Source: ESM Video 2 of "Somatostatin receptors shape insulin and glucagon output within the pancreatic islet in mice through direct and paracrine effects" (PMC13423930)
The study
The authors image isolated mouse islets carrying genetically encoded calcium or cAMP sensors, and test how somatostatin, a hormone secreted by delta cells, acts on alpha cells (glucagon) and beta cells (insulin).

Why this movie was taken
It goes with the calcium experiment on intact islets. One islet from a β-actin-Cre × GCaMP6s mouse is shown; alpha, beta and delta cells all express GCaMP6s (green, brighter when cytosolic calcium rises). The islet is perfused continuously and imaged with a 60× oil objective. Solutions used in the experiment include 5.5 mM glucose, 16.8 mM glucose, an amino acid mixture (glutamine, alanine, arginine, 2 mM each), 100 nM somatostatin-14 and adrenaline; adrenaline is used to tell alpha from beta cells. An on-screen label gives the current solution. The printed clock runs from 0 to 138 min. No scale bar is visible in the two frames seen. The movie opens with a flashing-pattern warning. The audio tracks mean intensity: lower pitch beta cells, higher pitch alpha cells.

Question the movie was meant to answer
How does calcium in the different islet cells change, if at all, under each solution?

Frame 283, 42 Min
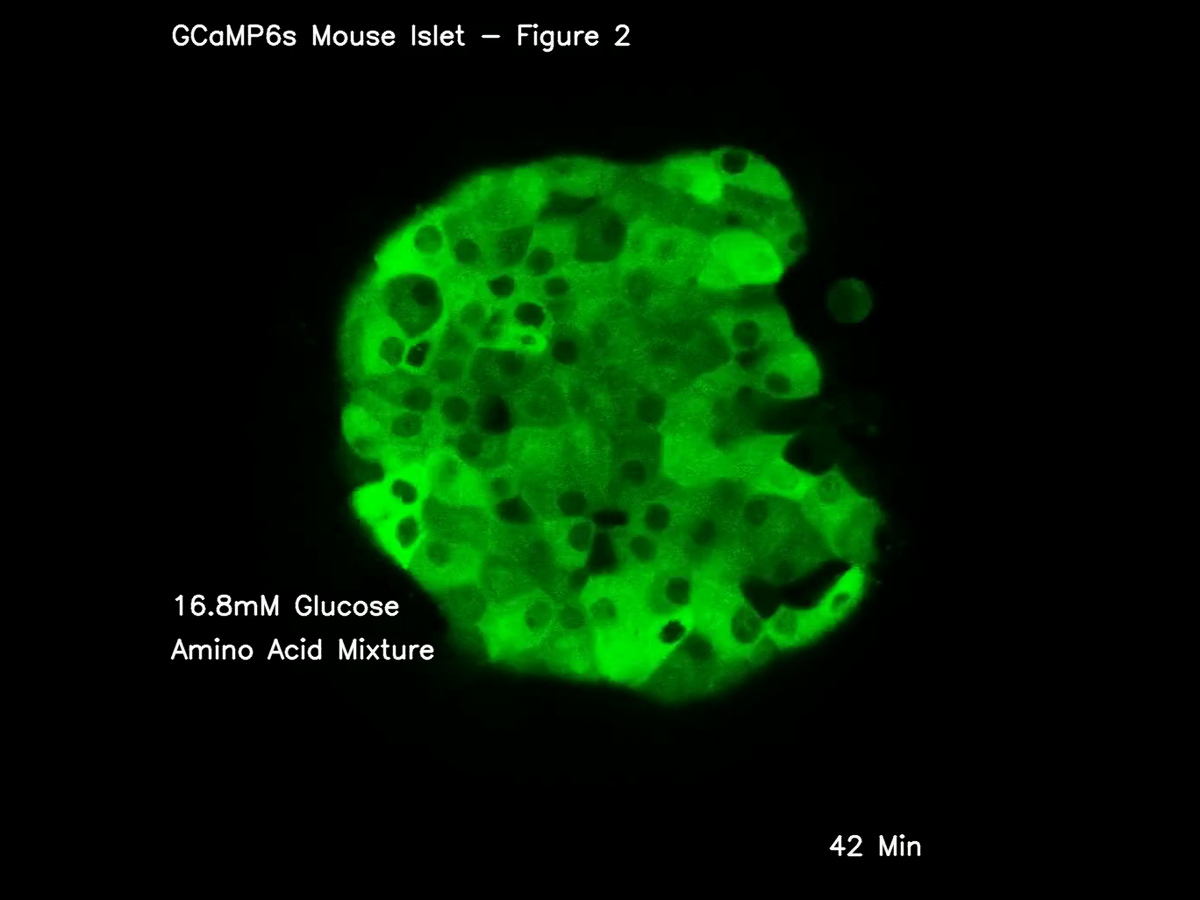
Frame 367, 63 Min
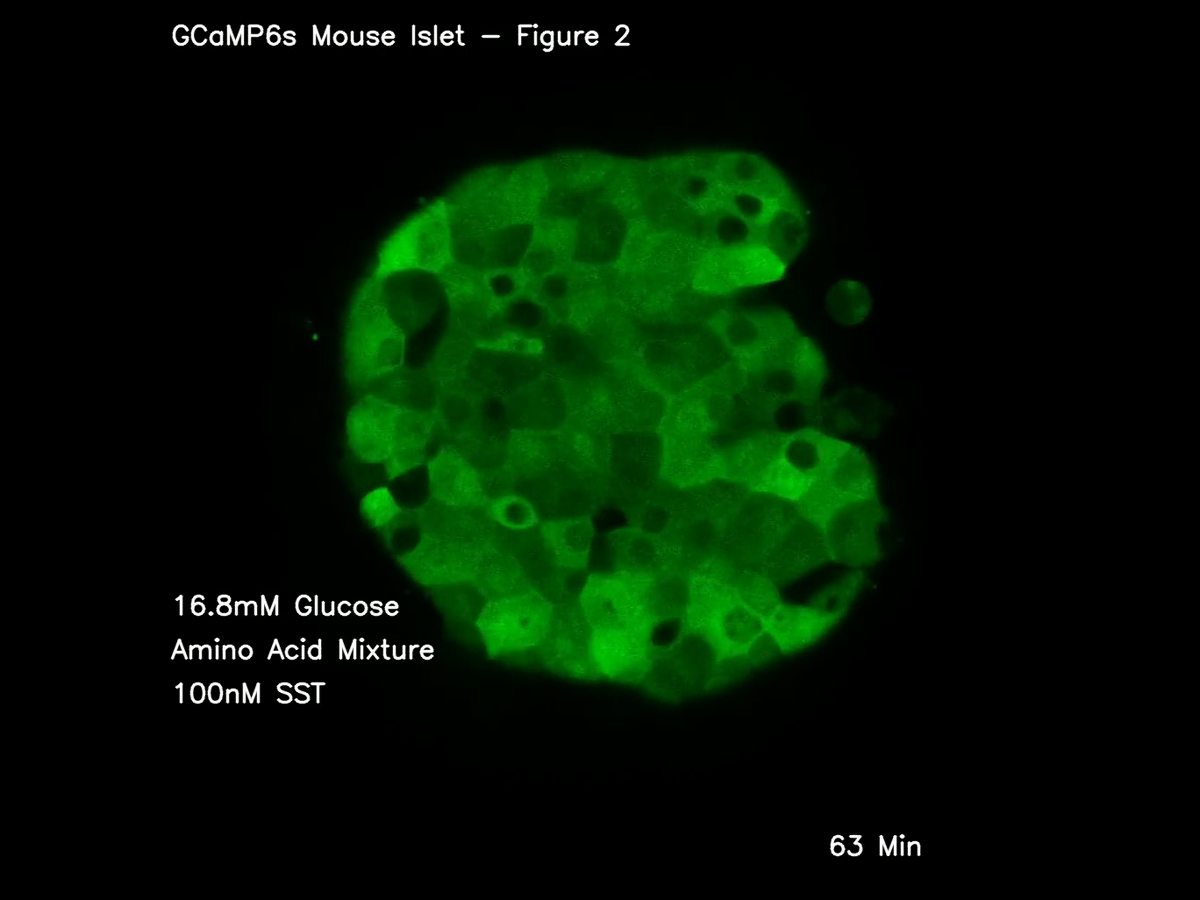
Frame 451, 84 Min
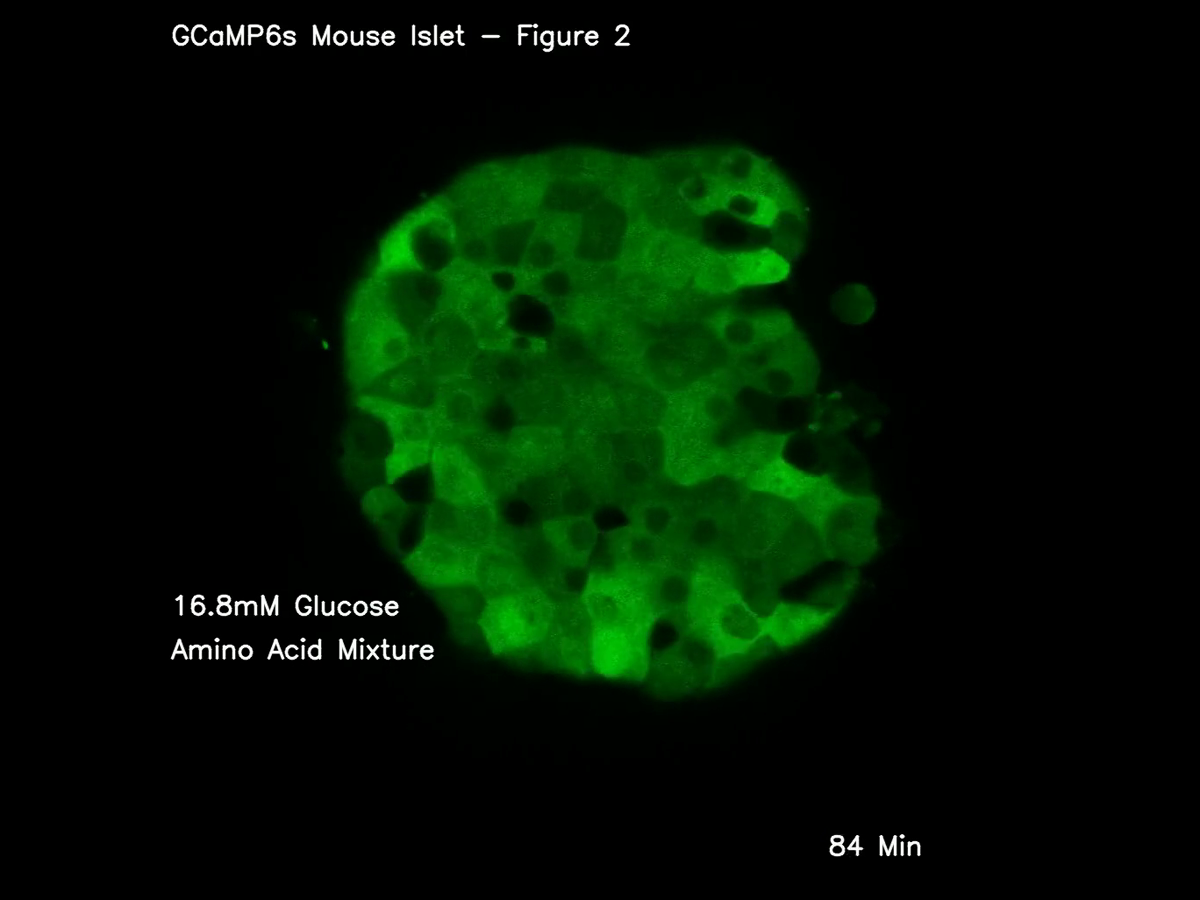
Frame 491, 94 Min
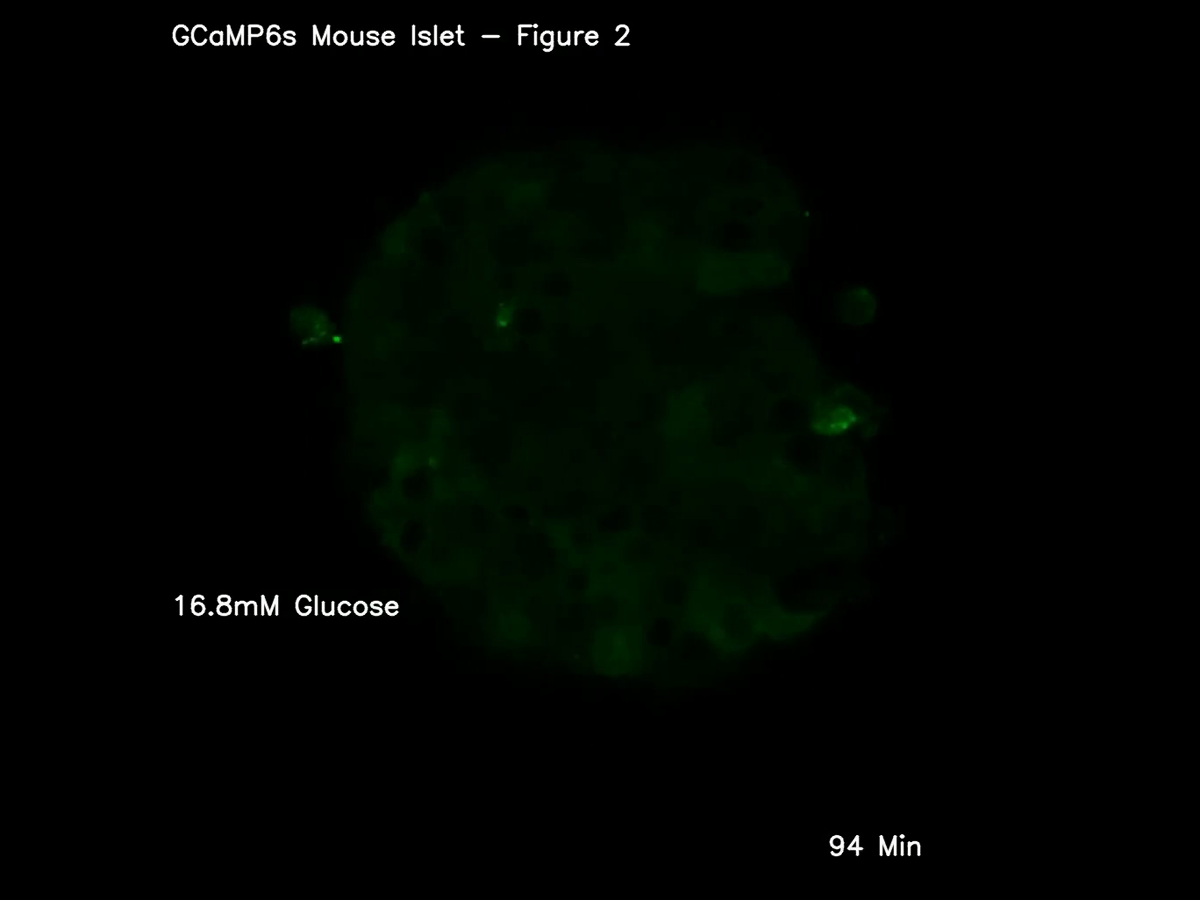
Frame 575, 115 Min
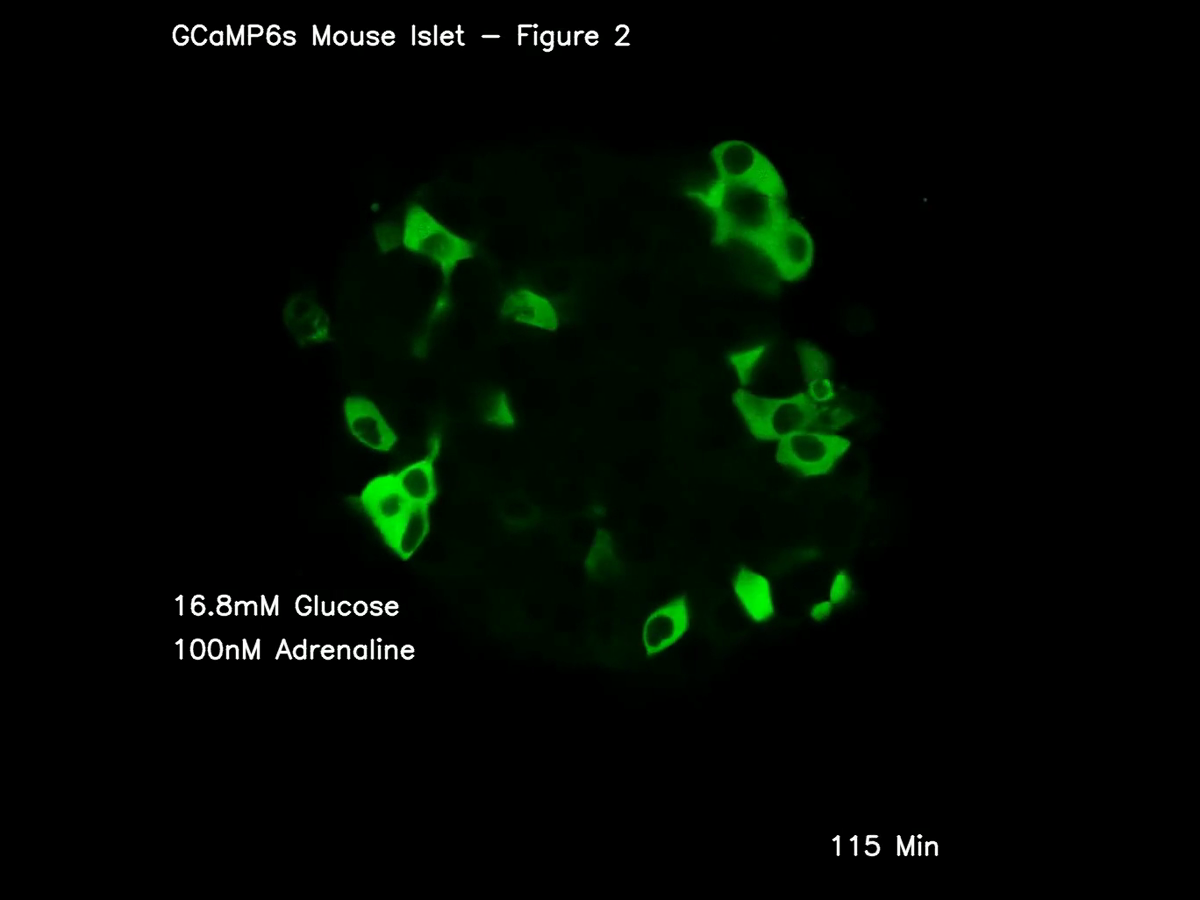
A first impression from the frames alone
The cell that breaks through somatostatin does not clearly pass the adrenaline test for an alpha cell. Seen: this cell is bright with amino acids (43, 47 and 63 min), in somatostatin (71 min) and at 81 min. It is one of the brightest cells in KCl (132-135 min). During adrenaline (114-119 min) only a faint arc is visible at its position, while the flank, lobe and rim cells are saturating. Its outline in KCl matches its earlier outline, so a permanent loss from the focal plane is unlikely. Earlier notes called it a probable alpha cell and counted its 71 min pulse as alpha-cell escape from somatostatin. Inference: it may be a delta cell, which amino acids can excite and adrenaline is expected to inhibit, or an alpha cell with weak adrenoceptor coupling. Its dark profile in glucose-only waves argues against a typical glucose-responsive delta cell, so identity is open. If it is not alpha, the remaining alpha cells were silenced more completely than the notes imply. If it is alpha, there is a subtype resistant to both somatostatin and adrenaline.

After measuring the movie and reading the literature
One alpha-like islet cell barely answers adrenaline
In one mouse islet, one unstained cell that flashes with amino acids like an alpha cell gives only a faint, steady calcium rise to adrenaline while most alpha cells light up, yet the authors' own map draws it as an alpha cell.

Untested first: the files hold no stain and no z-stack for this cell, so its identity and the cause of its weak response are inference.

The observation holds for one cell in one islet. It sits just inside the lower-left flank, keeps its outline from amino acids to KCl, fills to about 180 display units with amino acids, later pulses independently of its neighbours, and exceeds 200 in KCl. In adrenaline it shows a faint ring, 20.3 against 12.2 just before, about 4% of its KCl step, while most traced responders reach 82-166. The step is one-sided, and it vanishes statistically if the baseline includes beta-cell waves that bleed into the mask. It is thus weak at best; what is firm is the absence of a spike.

The best reading is an alpha cell that answers adrenaline weakly or was poorly sampled. It acts like its alpha neighbours with amino acids and is at background in 5.5 mM glucose, unlike two delta-like sites; but one of those sites also brightens in adrenaline, so a delta cell is not excluded.

The source paper partly covers this. ESM Video 1 is the same recording, and the authors draw an alpha region on this cell. Of 25 regions I extracted, 5 have a median adrenaline step under 20 units: two fire briefly and three never spike, of which this is the only clear one, the others being a fragment near label text and a cell dim in KCl. Their filter is a t test, but my version rejects some regions they drew, so I cannot say how this cell qualified. About 95% of its region is coloured as beta contamination, even at the 71 min pulse when the raw ring outshines its surround; the saturated display hides what remains.

The wider inference fails. Resistance to both hormones is not shown: somatostatin halves the median, but it does not recover on washout, and pulses are too few to count (2, 2, 3 in the windows before, during and after). Two small adrenaline-positive regions also pulse during somatostatin, so removing this cell would not show that the rest were fully silenced.

In ESM Video 5, 7 of 7 traced alpha-like sites spike when the adrenaline label appears and 3 then stay silent. Brief responses recur; a cell with no spike does not. Uneven adrenaline responses are already plotted by the authors (Cell 57). What is left is a single weak case and a caution about the contamination step. Staining this cell for glucagon and somatostatin would decide.

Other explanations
1) Delta cell, about 17%. For: oval shape; a thin process to a bright spot near (600,505) in the adrenaline mean. Against: 2 of 2 delta-like sites are active in 5.5 mM glucose (medians 41 and 48), this ring is not; a bright process beside it at frames 125 and 133 does not follow the ring. But delta identity of those two sites is itself inferred, and one of them (435,453) rises in adrenaline (37.6 to 61.6, max 129), possibly from the overlapping flank alpha process, so a rise does not cleanly exclude delta. 2) Faint arc is glow or an abutting process and the cell is adrenaline-negative, about 13%. For: one-sided step. Against: a full faint ring round the nucleus in raw Video 1. 3) Alpha subtype resistant to both hormones, about 5%. Somatostatin evidence is inconclusive, not supportive of either side: median falls 97 to 55 but stays 55 after washout, and threshold pulses number 2, 2 and 3 in windows of about 20, 19 and 38 frames (the first somatostatin one is wash-in). 4) Permanent loss of focal plane: unlikely, KCl outline correlation 0.94.

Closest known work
Nearest: PMC13423930 (opened, the source): draws this cell as an alpha ROI and plots a brief adrenaline responder (Cell 57). Left as new: this cell's near-absent response and the heavy contamination marking on it. PMC8321243 (opened in passages): states that adrenaline is believed to act on roughly all alpha cells, with sensitivity depending on receptor density; uses cAMP and 10 uM, not calcium and 100 nM. PMC3471958 (opened in passages): alpha cells differ in calcium response to tolbutamide; no adrenaline passage found. PMC5016554: abstract only, transcriptomes. Eight searches run; open-access only.

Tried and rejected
Claim that the cell is clearly suppressed by somatostatin: dropped, the median does not recover on washout. Claim that it would pass the authors' filter easily: dropped, baseline-dependent. Claim that several confirmed responders pulse in somatostatin: narrowed to small regions r27 (144) and r31 (104) near frames 393-397; rises of r31 and r34 at 405-407 fall at the label's end (407 has no SST label). Video 5 site (171,803) as adrenaline-negative: dropped, it spikes. Shift-mask null: not clean. Nucleus tracking failed in adrenaline and KCl. Label text caught as regions was ignored.

